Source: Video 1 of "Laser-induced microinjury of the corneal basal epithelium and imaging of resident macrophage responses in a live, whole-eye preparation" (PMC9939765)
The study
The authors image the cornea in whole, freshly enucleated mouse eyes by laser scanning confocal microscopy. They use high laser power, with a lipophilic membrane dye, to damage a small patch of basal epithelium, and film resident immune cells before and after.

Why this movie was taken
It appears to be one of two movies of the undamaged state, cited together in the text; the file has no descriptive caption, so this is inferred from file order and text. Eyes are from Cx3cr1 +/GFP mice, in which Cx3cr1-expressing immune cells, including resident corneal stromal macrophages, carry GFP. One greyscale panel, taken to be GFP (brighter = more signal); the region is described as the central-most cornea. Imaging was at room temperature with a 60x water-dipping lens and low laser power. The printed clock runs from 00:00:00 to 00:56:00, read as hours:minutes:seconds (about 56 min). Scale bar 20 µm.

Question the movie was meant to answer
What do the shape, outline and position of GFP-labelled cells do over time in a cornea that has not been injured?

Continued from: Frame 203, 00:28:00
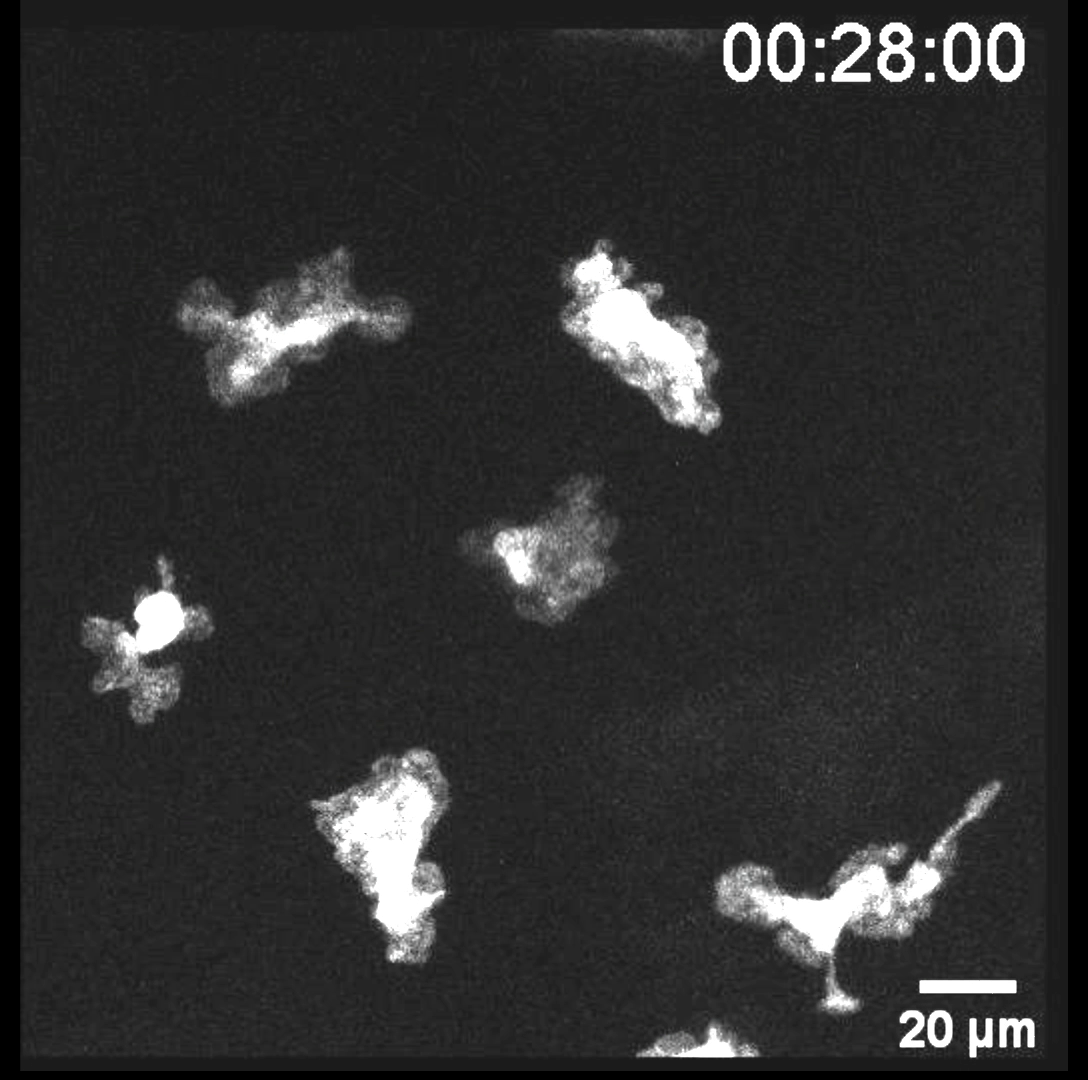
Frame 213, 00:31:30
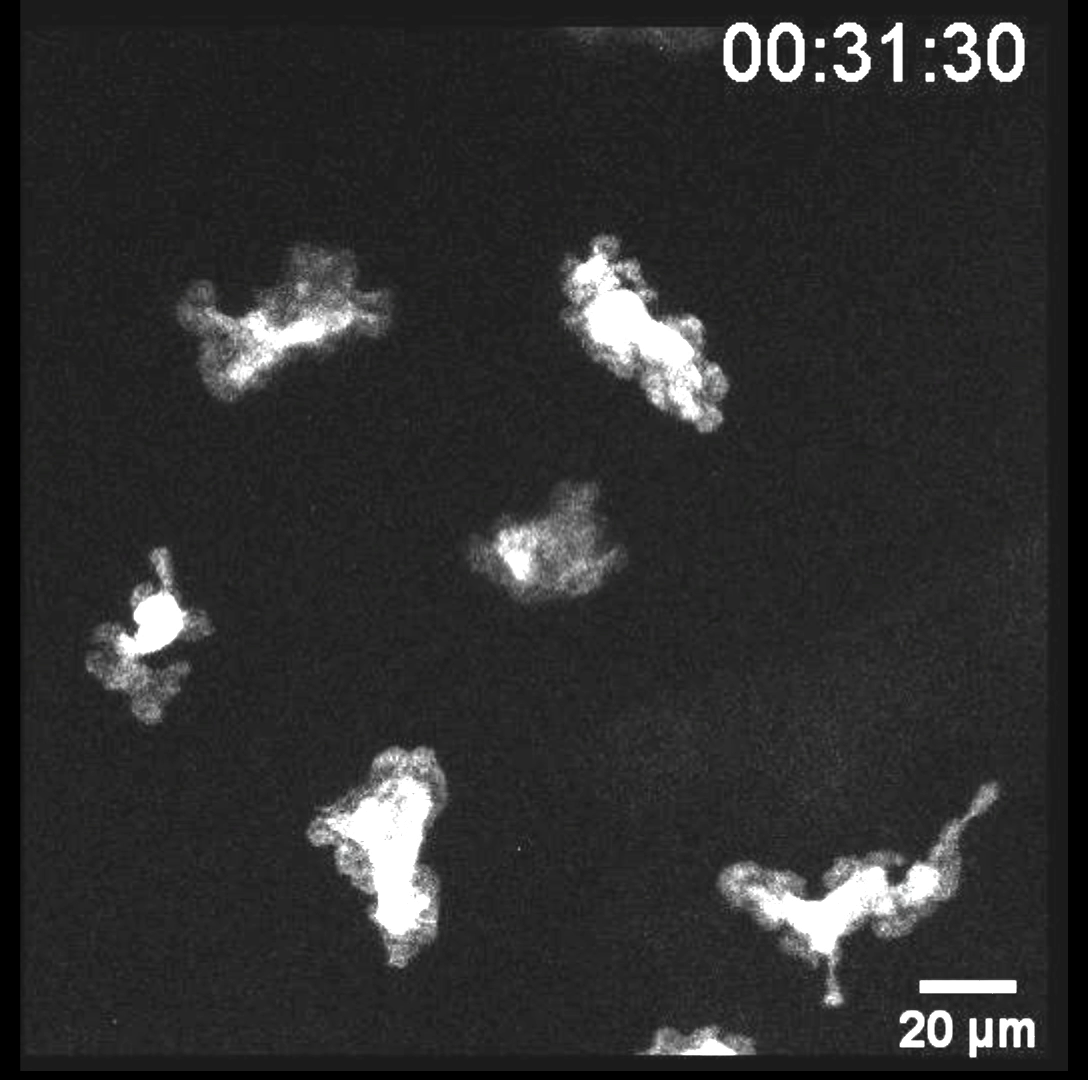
The resident cells have taken back several of the lobes they had just made, and half an hour of edge remodelling has carried five of the six almost nowhere. The exception is small: relative to its neighbours, the faint sheet-like cell's brightest region has crept about 3 µm since the start, in steps too small to see between successive images. In this interval it has hardly moved, while the cell has withdrawn its new lower lobe by about 4–5 µm and put out a small point on one side. The multi-armed cell has shortened its knobbed arm by about 4 µm and left a forked end, while broadening another lobe.

The stretched cell has collapsed the foot on its side process into a small knob, yet the process keeps nearly all its reach. So brief a foot is weak evidence for adhesion; a stiff internal cytoskeleton could also hold the length. Its long process has regained a small knob, as membrane advances along the shaft's base, and a thin lobe now roofs most of its cleft.

The bright wedge-shaped cell has rounded its pointed corner into a lobe, probably as the tip let go and cortical tension or local spreading reshaped it.

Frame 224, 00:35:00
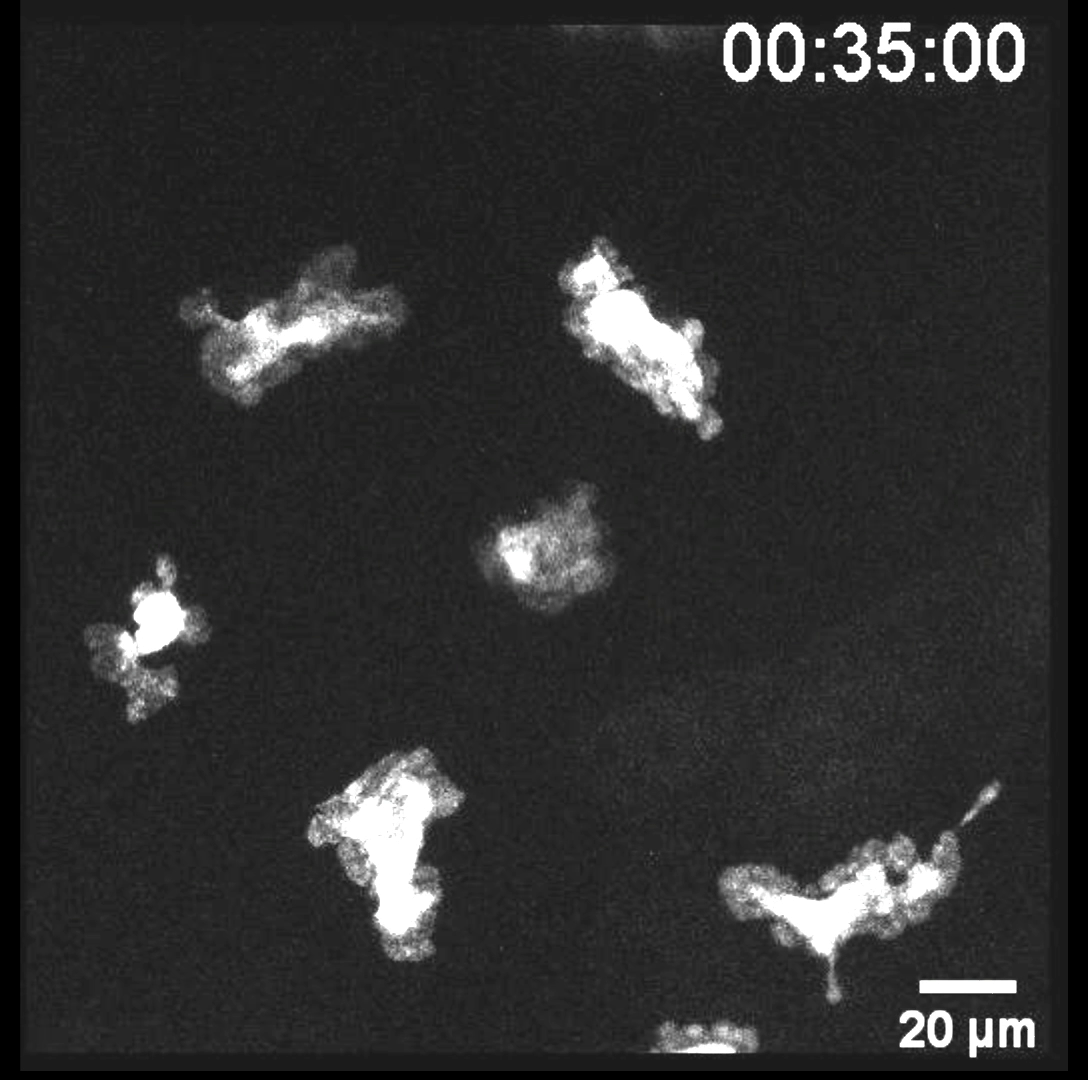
The resident cells keep redistributing cytoplasm around nearly fixed bodies, and the stretched cell gives the clearest sign yet that its long process is held at its tip. The shoulder of membrane that had advanced along the shaft has drawn back into a rounded lobe, leaving only a barely detectable thread, about 1 µm wide, to a tip that has scarcely moved. An unanchored tip would probably have been pulled in too, although a stiff core or a tip already severed would look the same. The same cell's cleft, open at 00:24:30 and partly roofed since, is now ringed by lobes, further favouring folds over a vacuole.

The compact cell has shortened its upper process slightly into a bead on a thin neck. The wedge-shaped cell has pushed out a corner by about 4 µm on one side, and the multi-armed cell has filled its fork into a blunt lobe while shrinking a broad one. The bright elongated cell has withdrawn the small lobes that arched beside its neck; the neck itself has not narrowed. The faint sheet-like cell has swapped its side point for a lower lobe, its brightest region unmoved in this interval.

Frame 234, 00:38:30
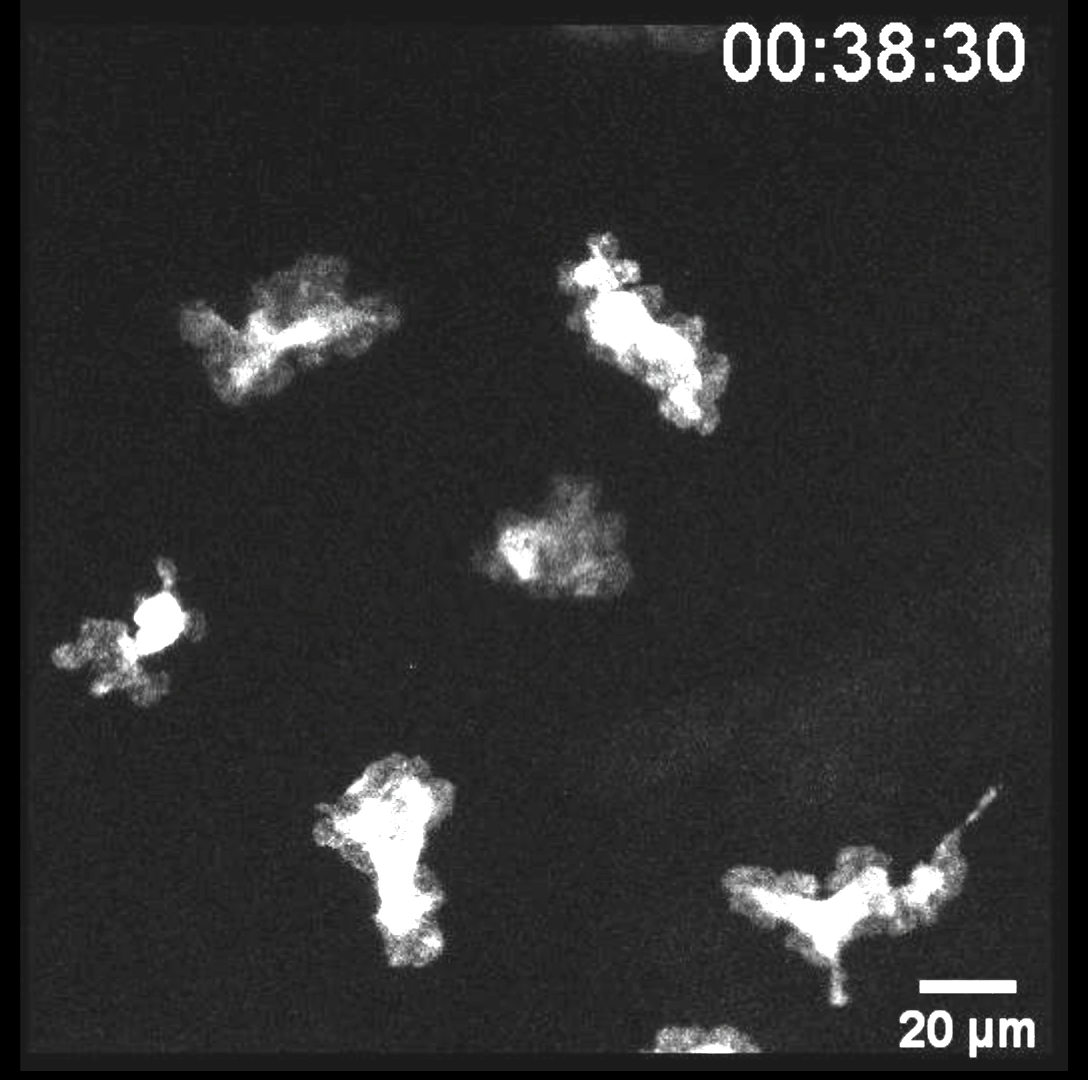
The resident cells keep shifting membrane around nearly fixed bodies, and the stretched cell settles one open question: its long process was probably not severed. Cytoplasm has refilled the base into a tapered cone, and GFP signal runs almost unbroken to a tip that has stayed in place, though its knob has thinned. A tip held against the matrix or a stiff core remains possible. The same cell has withdrawn the lobes that ringed its gap, leaving an open notch, so reversible folding now explains that gap better than a vacuole.

The compact cell has reached about 7 µm outward with one lobe while drawing in its lower lobe, probably through local actin assembly and contraction. The multi-armed cell has broadened its narrow-necked knob into a wide lobe. The wedge-shaped cell has pulled back about half of the corner it had just extended. The faint sheet-like cell has swapped its lower lobe for a sideways advance of about 4 µm, while its brightest region adds under 1 µm to its slow creep.

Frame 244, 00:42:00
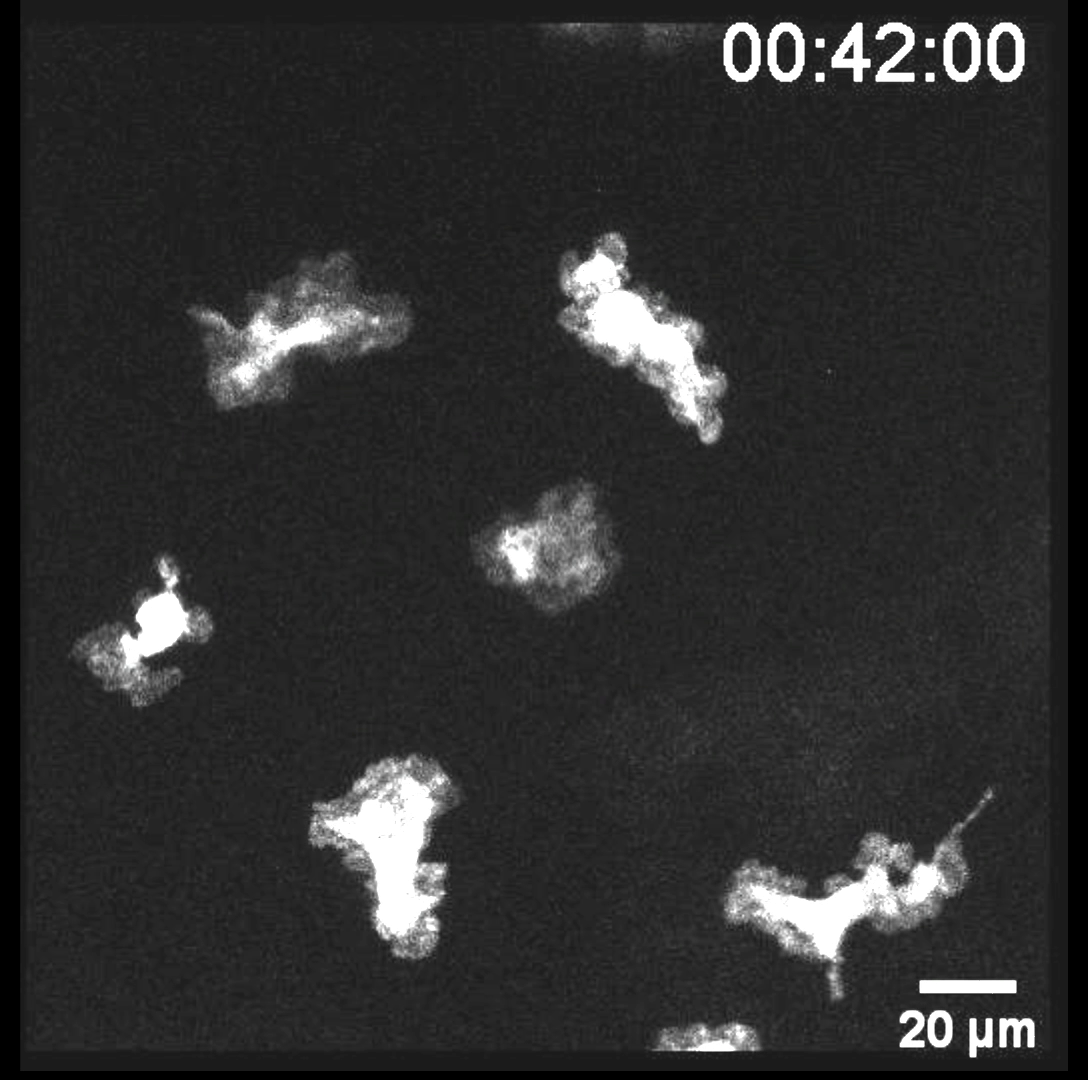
The resident cells are still swapping lobes around fixed bodies, and the stretched cell now supports the folding explanation for its gap. A lobe that lay beside the open notch has shifted and split, almost ringing the notch again. Such repeated opening and closing is hard to reconcile with a stable internal vacuole. The cell's long process has thinned but keeps nearly the same reach. Its side process has lost its small knob and shortened by only about 1 µm, so neither process needs a swollen tip to persist.

The multi-armed cell has reduced its recently widened lobe to a thin spike while broadening the opposite arm, perhaps because membrane withdrew around a lingering contact. The compact cell has drawn back its outward lobe by about 4 µm and enlarged a small one across its body. The faint sheet-like cell has extended a lower lobe by about 3–4 µm while pulling in one side, its brightest region unmoved. These opposing changes favour local actin turnover over travel.

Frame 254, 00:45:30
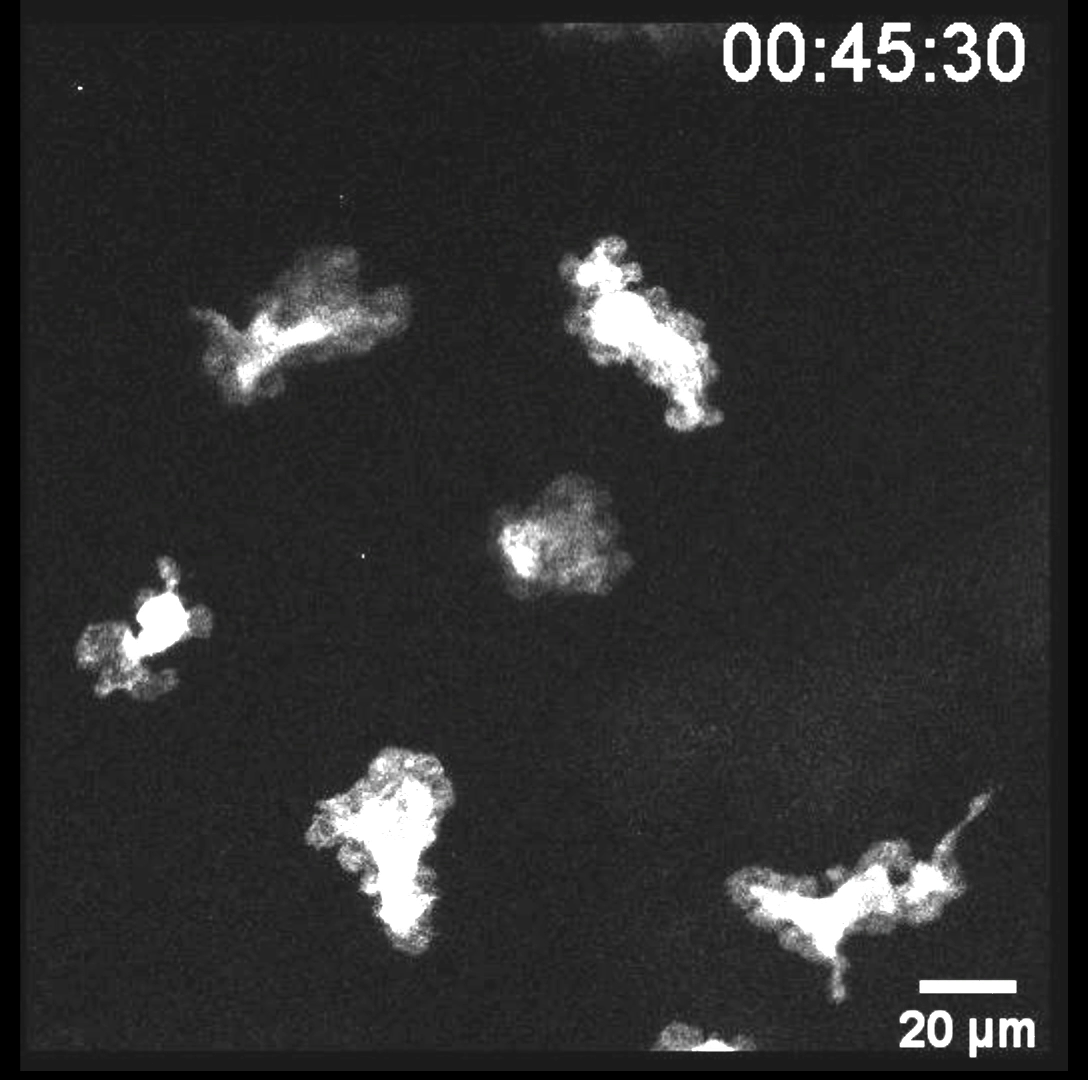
The resident cells continue to exchange lobes around nearly fixed bodies, and the stretched cell has now closed the ring around its notch, leaving a small dark gap. Because this follows directly from the nearly closed lobes seen at 00:42:00, enclosure by folding membrane explains the gap well, though lobes overlapping at different depths could look the same. Its long process has thickened unevenly and gained a small swelling near the tip without losing reach, as if cytoplasm had moved back along a persistent shaft.

The multi-armed cell keeps its thin spike while reshaping the membrane around it, which fits the lingering contact suggested earlier. The faint sheet-like cell has withdrawn one side and its lower lobe by about 3 µm each, while advancing about 2 µm on the opposite side. Its brightest region has barely shifted in this step, yet over 45 minutes it has crept about 4 µm in one direction relative to its neighbours, roughly 5 µm per hour. That could be very slow crawling or a tilted sheet sliding through the optical section. The bright elongated cell has shortened its tapered end into a two-lobed foot, probably through local contraction and respreading.

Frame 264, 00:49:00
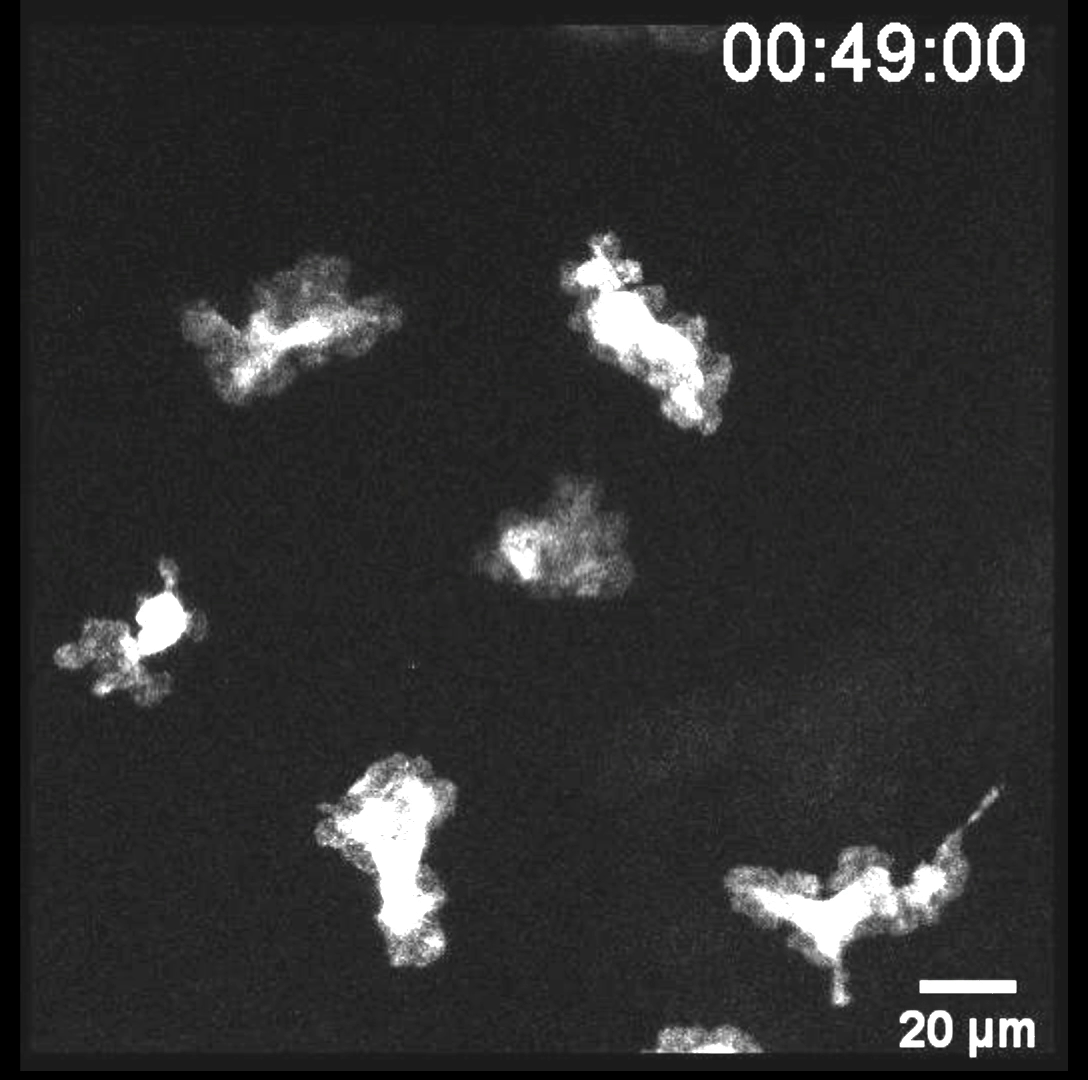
The resident cells cannot be followed into this step, because the image at 00:49:00 is the one already shown at 00:38:30. All six cells repeat every lobe and cleft, and even the background grain returns in place after a shift of about 0.4 µm. Living edges that remodel within 3.5 minutes could not restore every outline at once, and detector noise never repeats, so this is a duplicated image rather than a biological reversal. The recorded area had drifted gradually from 00:21:00 to 00:45:30 and here jumps back to its 00:38:30 position, so the earlier showing is probably the genuine one.

Several apparent events therefore did not happen. The multi-armed cell's spike seems to fill into a wide lobe, the stretched cell's ring seems to reopen, the compact cell seems to throw its lobe outward again, and the faint sheet-like cell seems to step back, but all of these only replay 00:38:30. What the cells did after 00:45:30 is not shown, so this image adds no evidence for a repeating lobe cycle.

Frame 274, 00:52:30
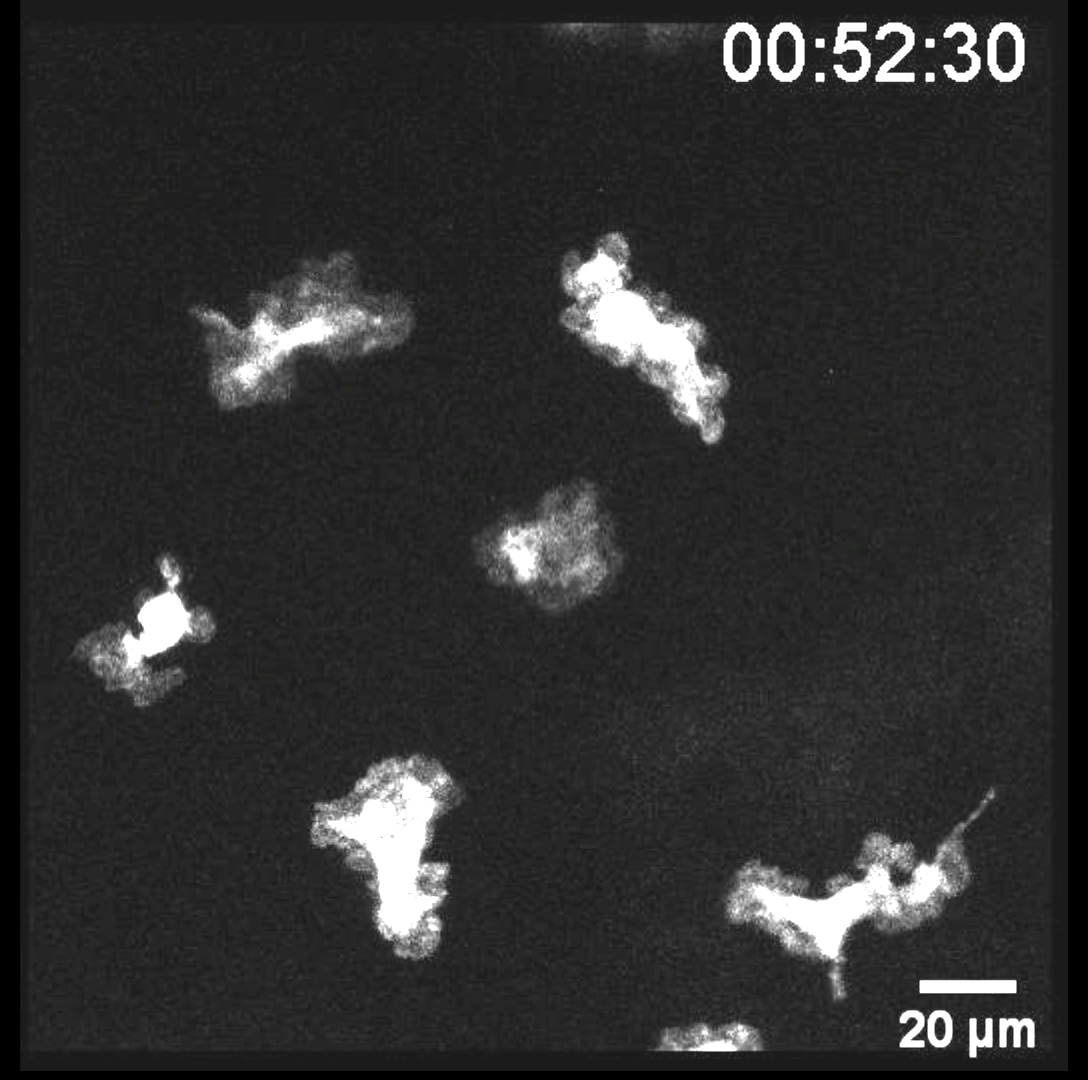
The resident cells show nothing new at 00:52:30, because this image repeats 00:42:00 just as the previous one repeated 00:38:30. The same outlines return in all six cells with the same background grain, again displaced by about 0.4 µm. The multi-armed cell's arm has not gone from lobe back to spike: the wide lobe and the thin spike are both replays of the single change seen between 00:38:30 and 00:42:00. That change happened once, so it does not show that membrane drains and refills around a retained contact.

The same holds for the stretched cell's split lobes, the compact cell's withdrawn lobe and the narrowed end of the bright elongated cell. Their exact recurrence says nothing about how reversible the edges are. The genuine sequence up to 00:45:30 still shows lobes coming and going in every cell, without a fixed rhythm.

